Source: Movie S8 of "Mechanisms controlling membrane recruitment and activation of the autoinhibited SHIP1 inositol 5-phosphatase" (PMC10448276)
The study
The authors use purified proteins on artificial supported lipid bilayers, and neutrophil-like cells, to test how lipids and protein partners control the membrane recruitment and activity of SHIP1, an enzyme that removes a phosphate from the lipid PI(3,4,5)P3.

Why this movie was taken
It belongs to single-molecule dwell time measurements on a bilayer combining two lipids. No cells are present. The protein is the central part of human SHIP1 (PH-PP-C2: phosphatase domain with its two flanking proposed lipid-binding domains), fused to the fluorescent protein mNeonGreen and made in bacteria. The bilayer is 78% DOPC, 2% PI(3,4,5)P3 and 20% phosphatidylserine (PS). TIRF microscopy excites only a thin layer at the glass, so bright spots report labelled protein at or very near the membrane. Single greyscale panel; frames taken every 12 ms, played at 20 frames per second; printed clock 0 to 4.776 s; scale bar 2 µm. The associated figure used 200 pM protein; the movie legend does not state the buffer salt.

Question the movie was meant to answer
Does this protein associate with a membrane containing both lipids, and how long does each spot remain and does it move?

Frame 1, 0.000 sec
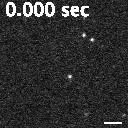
SHIP1 works at the inner face of the plasma membrane in blood cells, where it removes the 5-phosphate from PI(3,4,5)P3 to make PI(3,4)P2 and so reshapes PI3-kinase signalling. To reach its substrate, the enzyme must first move from solution onto the membrane. Here that step is isolated: the catalytic core with its flanking PH and C2 domains meets a fluid bilayer of mostly neutral DOPC, with sparse, highly charged PI(3,4,5)P3 and abundant, singly charged PS. No receptors or adaptor proteins can help, so any capture must come from contacts with the bilayer, either specific lipid binding, general electrostatic attraction, or sticking at bilayer defects. How long each molecule stays, and whether it diffuses with the lipids or stays fixed, should help separate these.

At the start, very little protein is on the membrane: three distinct mNeonGreen spots, two of them about 1 µm apart, plus a few fainter candidates near the noise, in a field roughly 14 µm across. Such sparse occupancy fits picomolar protein and probably weak or brief binding. The similar brightness and compact shape of the three spots suggest single molecules, but one frame cannot prove this, nor show when they arrived or whether they move.

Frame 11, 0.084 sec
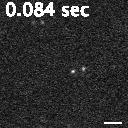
SHIP1's core is now visibly exchanging between solution and membrane: some molecules appear and vanish within one or two 12 ms exposures, while others last several. One of the initial pair is gone by 24 ms. A newcomer lands at 12 ms, well apart from the others, stays within about 0.2 µm for four exposures and is lost by 60 ms. This supports the weak, brief binding suspected earlier. Loss probably means unbinding, since this construct held on glass bleached with a time constant of 2.7 s in later work (PMC12657763), although blinking can't be excluded. Dim or smeared spots may be molecules that arrived, left or moved during an exposure.

Two positions stand out. The other member of the pair stays within a few tenths of a micrometre until 60 ms, briefly dimming, then is lost. The central spot dims and shifts about 0.6 µm by 24 ms, a plausible fast step or a replacement by a second molecule, then stays within roughly 0.2 µm to the present. A protein dragging several lipids could wander that little in 60 ms: later work found about 0.2 µm²/s for most steps of this construct (PMC12657763). No trap is needed, though sticking at a bilayer defect remains possible. A newcomer now lies about 1.2 µm from it.

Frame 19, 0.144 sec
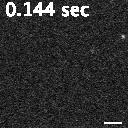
SHIP1's core keeps turning over: within 60 ms every molecule seen at 0.084 s is lost and others have landed elsewhere, so the membrane stays almost empty. The central molecule and its neighbour are still present at 0.096 s but both gone by 0.108 s. If the central spot was one molecule throughout, it stayed about 0.1 s, longer than most here. A separate arrival, faint at 0.096 s while both were still bound, brightens about 1.4 µm from the neighbour and holds its place to within about 0.1 µm until 0.120 s, then is lost. By 0.144 s only a dim smear lies roughly 1 µm away, a distance that would need very fast movement or a brief hop off the membrane, so it may be another molecule.

Restricted movement at several positions, with no return to the central site, weakens my defect idea without excluding it. The small displacements fit slow diffusion, probably from dragging several lipids, PI(3,4,5)P3 or PS, but these frames cannot tell which. A molecule near the field's edge, faint at 0.120 s, may be the brighter one now 0.4 µm away.

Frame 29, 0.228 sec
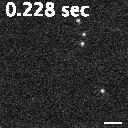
SHIP1's core continues independent landing and loss, and membrane occupancy swings from almost none to four clear molecules. The edge molecule is gone by 0.168 s. The dim smear seen at 0.144 s gives way to a sharp spot at the same place at 0.168 s, so a real molecule probably landed or slowed there. By 0.192 s no bright spot remains, so binding outlasts only a few exposures. The later rise probably reflects chance arrivals at picomolar protein, not cooperative recruitment.

Mobility differs between the newcomers. One, bound from 0.204 s, holds still until 0.216 s; its likely continuation at 0.228 s lies about 0.3 µm away, a step compatible with lipid-like diffusion. Another molecule, 1 µm from its landing place, has just arrived or jumped, leaving that link uncertain. A separate molecule stays within 0.1 µm from 0.216 to 0.228 s. This mixture tempers my slow-diffusion suggestion: pauses and faster steps both seem possible, but which lipids hold the protein remains unresolved.

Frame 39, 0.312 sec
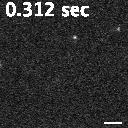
SHIP1's core now shows two behaviours at once on the same bilayer: one molecule barely moves while others step or leave. The isolated molecule low in the field, bound since 0.216 s, holds within about 0.1 µm until 0.288 s, dims in its last exposure, and is gone by 0.300 s. At about 0.2 µm²/s, the slow rate later reported for this construct (PMC12657763), a protein would typically drift only some 0.2 µm in that time, so slow lipid-bound diffusion can explain it without a trap.

Meanwhile, a dim, broad spot shifts roughly 0.5 µm between 0.240 and 0.252 s and stays faint and spread at 0.264 s, as expected for a fast molecule blurred while near the membrane. Another, lower left, shifts about 0.3 µm and lasts only two exposures.

In the former group, a molecule holds still from 0.252 to 0.276 s and is then lost. A new spot 1.2 µm away appears at 0.288 s, moves about 0.2 µm by 0.300 s, and may be the molecule found another 0.7 µm on at 0.312 s. A molecule near the field's edge, bright at 0.216 s and faint at 0.240 s, has a counterpart within about 0.3 µm at 0.312 s. That could be a local trap, but chance or recapture would look the same.

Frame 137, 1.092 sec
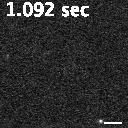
SHIP1's core is still exchanging, now more sparsely: all the molecules bound at 0.312 s are gone, and clear molecules average about one per exposure, against nearly three during the first 0.3 s. Many exposures, such as 0.792 s, hold none, and a few hold up to four. There is no build-up, as expected for weak binding fed by a picomolar pool. The early drop could be chance, bleaching or fewer landings.

Some molecules last clearly longer. One keeps within about 0.2 µm from 0.312 to 0.372 s, dimming for one exposure; another lands 0.2 µm from its resting place at 0.360 s and then holds within 0.1 µm until 0.432 s. Near the left edge, signal stays within about 0.1 µm from 0.984 to 1.020 s, then weak signal returns nearby until 1.092 s, perhaps recapture. It lies more than 1 µm from the earlier edge position, so it gives no support to a sticky site there.

A molecule that arrives dim at 0.900 s steps about 0.5 µm by 0.912 s and then keeps within 0.2 µm until 0.960 s. One low in the field stays within about 0.3 µm from 0.984 to 1.056 s, shifts about 0.5 µm by 1.068 s, and is lost by 1.092 s. Quick steps joined to slow periods suggest one protein changing its hold on the lipids.

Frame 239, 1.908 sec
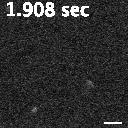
SHIP1's core remains in sparse, reversible exchange with the bilayer: no molecule seen at 1.092 s is still bound, including the bright, sharply focused one low in the field, and later moments show from none to a few spots. Fresh arrivals keep coming without build-up, consistent with soluble protein resupplying a membrane that releases it quickly.

Two neighbouring signals low in the field are among the longest-lived so far. A dim one stays within about 0.15 µm in most exposures from 1.692 to 1.788 s, well above noise. About 0.6 µm away, another is present in every exposure from 1.812 to 1.884 s, drifting only about 0.2 µm after its first. They could be one protein that stepped or briefly left between, or two. Their slow drift fits a protein held by several lipids.

Other molecules move faster. One shifts about 0.6 µm between 1.824 and 1.836 s, then only 0.2 µm by 1.848 s, and is gone. At 1.908 s two spots are broad and dim, one stretched, probably because the proteins moved during exposure. Mostly slow lipid-bound movement with occasional quick steps fits best so far; whether PS or PI(3,4,5)P3 holds it remains unresolved.

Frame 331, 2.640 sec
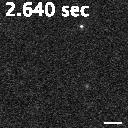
SHIP1's core is still sampling the bilayer by brief, reversible binding, with no sign of accumulation. Near one of the blurred spots of 1.908 s, a sharp molecule appears about 0.7 µm away at 1.920 s, perhaps the same protein slowing down, and drifts only about 0.3 µm before it is lost by 1.992 s. Occupancy later falls from several molecules at 2.340 s to none at 2.448 s before new arrivals appear.

The clearest stop-and-go visit is on the right side of the field. A molecule holds within 0.1 µm from 2.328 to 2.352 s, steps about 0.65 µm in each of the next two exposures, holds again within about 0.15 µm until 2.412 s, steps 0.4 µm, dims, and is lost by 2.436 s. Smeared trails during the steps make one moving protein likely, bound about 0.1 s. A fixed defect could not explain this; changing between tight and loose lipid contact could, as could tiny hops off and back onto the membrane, known for other C2 domains (PMC4671060).

Another molecule, dim at 2.568 s, steps about 0.4 µm and then holds within 0.1 µm until 2.616 s. The sharp spot now present is 1.7 µm farther on, so replacement is more likely. A dimmer arrival lies elsewhere. Mobility alone cannot separate PS from PI(3,4,5)P3 binding.

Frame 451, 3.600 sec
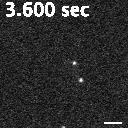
SHIP1's core still binds briefly, but occupancy is now clearly lower: about 0.7 clear molecules per exposure since 2.640 s, with half of the exposures empty, against nearly three in the first 0.3 s and just over one through much of the next 1.6 s. The brightest spots have not dimmed, so focus loss is unlikely. Substrate depletion is also unlikely, because 2% PI(3,4,5)P3 is about 28,000 lipids per µm² (PMC12657763), far more than so few enzymes could remove in seconds. Bleaching or fewer labelled proteins near the surface are possible.

Mobility remains mixed. A molecule at 3.312 s has a counterpart within 0.1 µm at 3.336 s after one dark exposure, a blink or recapture, and is gone by 3.348 s. A dim signal at 3.408 s is followed by signal about 1.2 µm away and then partly back by 3.456 s, too far for ordinary lipid diffusion, so a hop through solution or replacement is more likely.

From 3.564 s a smeared molecule moves about 0.6 µm and is sharp and still by 3.588 s. As a molecule held from 3.552 to 3.576 s vanishes, another appears 1.2 µm away, within 0.2 µm of one bound there at 3.492 to 3.516 s. Whether that is hopping or a new arrival is open.

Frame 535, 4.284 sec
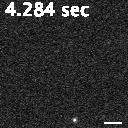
SHIP1's core is still landing and leaving independently. The molecules from 3.600 s are lost, and essentially none is clearly bound at 3.972, 4.020 or 4.056 s. Several then appear from 4.068 to 4.248 s, before a single bright new arrival remains. This rebound suggests that the quiet spell was chance rather than exhaustion of binding sites or soluble protein.

One long binding event lies on the right. A molecule stays within about 0.15 µm from 4.104 to 4.176 s, then at 4.188 s is 0.3 µm away with a faint trail back to its resting place, so the protein itself moved. It rests there, dimmer, at 4.200 s; a broad spot about 0.9 µm on at 4.212 s may be the same protein, and nothing remains by 4.224 s. It therefore stayed about 0.1 s, moving slowly before it stepped, which fits a loosening hold on the lipids better than a permanent defect.

In the upper field, a molecule holds from 4.164 to 4.188 s; signal lies 1.1 µm away at 4.200 s alone, then is back near the start from 4.212 to 4.248 s. Such steps in 12 ms are far too fast for lipid-bound diffusion, so replacement or a brief hop through solution is more likely. Which lipid provides the hold remains unresolved.

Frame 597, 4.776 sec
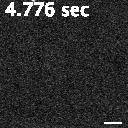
SHIP1's core ends the movie sparsely and briefly bound, at lower occupancy than it began. The bright molecule at 4.284 s is gone by 4.296 s. One molecule then lasts eight exposures, from 4.368 to 4.452 s, creeping about 0.3 µm in short steps before it is lost, as a protein slowed by several lipid contacts would. Occupancy falls from about three molecules at 4.476 s to almost none by 4.512 s, recovers by 4.668 s and empties again by 4.740 s. At 4.776 s only one molecule, cut by the field's edge, is evident.

A bright molecule at 4.656 to 4.668 s becomes two dim spots 0.7 µm apart at 4.692 s and a single spot between them at 4.704 s, so one protein caught moving within an exposure is the simpler reading, though a new arrival is possible.

Overall, the isolated core does bind and diffuse, mostly slowly with occasional quick steps, but stays only tens of milliseconds, rarely about 0.1 s; later work gives a dwell time constant of 83 ms on this composition (PMC12657763). Lasting recruitment probably needs partners: full-length SHIP1 on phosphotyrosine-peptide bilayers stayed 0.3 to 1.8 s there. Separating PS from PI(3,4,5)P3 binding needs bilayers lacking each lipid.

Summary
SHIP1 is a soluble enzyme that must land on a membrane to dephosphorylate PI(3,4,5)P3. Its catalytic core with flanking PH and C2 domains was tested here without cellular partners. Over almost 4.8 s the core kept landing on and leaving the bilayer, with occupancy varying from almost none (0.192, 0.792, 2.448, 3.528, 4.740 s) to a few molecules (0.000, 0.228, 3.600 s). More than half of the spots were clear for a single 12 ms exposure. The longest stayed about 0.1 s: the central molecule from 0 to 0.096 s, and others from 2.328 to 2.424 s, 4.104 to 4.200 s and 4.368 to 4.452 s.

Most linked molecules moved less than 0.2 µm per exposure, and a minority stepped 0.4–1 µm. Clear molecules averaged about 1.7 per exposure in the first 1.2 s but only about 0.9 afterwards, so visible binding roughly halved while the brightest spots stayed as bright.

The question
Does it associate? Yes: compact spots persist in place across successive exposures throughout the movie, and three or more linked exposures are common (more than 50 cases) but almost absent when the exposures are put in random order.

How long? Usually tens of milliseconds. The excess of spots near an earlier spot decays with a time constant of about 40 ms, and individual visits reach about 0.1 s. This is a rough value from one short movie, since fast molecules blur and are missed. Later work by the same laboratory gives 83 ms for this construct and lipid mix, and 2.7 s for bleaching, so most losses are probably unbinding (PMC12657763).

Does it move? Yes. The typical step is about 0.09 µm in 12 ms and displacement grows with time, giving roughly 0.2 µm²/s. About a quarter of steps are faster. Later work likewise found a slow majority (0.2 µm²/s) and a fast minority (1.6 µm²/s). Without bilayers lacking PS or PI(3,4,5)P3, the movie cannot say which lipid holds the protein.

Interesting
1. One visit can mix resting and stepping. Molecules held still, stepped and held again (2.328–2.424 s), or left a trail as they moved off (4.188 s). Steps of 0.4–1 µm between exposures were about four times commoner than chance arrivals predict, so many are the same protein. It may switch between tight, multi-lipid and loose contact, or hop briefly through solution, as other C2 domains do (PMC4671060). Confidence is moderate that single visits mix both; the mechanism is open. Faster imaging, PH or C2 mutants and varied viscosity would test it.

2. Sticky sites are not needed. Although one molecule at 0.228 s landed within about 0.1 µm of an earlier one, landing positions did not recur more often than chance, and a site capturing eight or more molecules should have stood out. Rare defects remain possible. Pure DOPC would be the control.

3. Visible landings decline early. Catalysis is an unlikely cause: 2% PI(3,4,5)P3 is about 28,000 lipids per µm² (PMC12657763), and the study's movie of a PLCδ PH domain, which is not an enzyme, also declines. Bleaching of protein near the surface, slow loss of protein to other surfaces or chance are candidates; confidence is moderate. A catalytically dead mutant, varied laser power and a PI(3,4)P2 sensor would separate them and show whether such brief visits allow turnover.

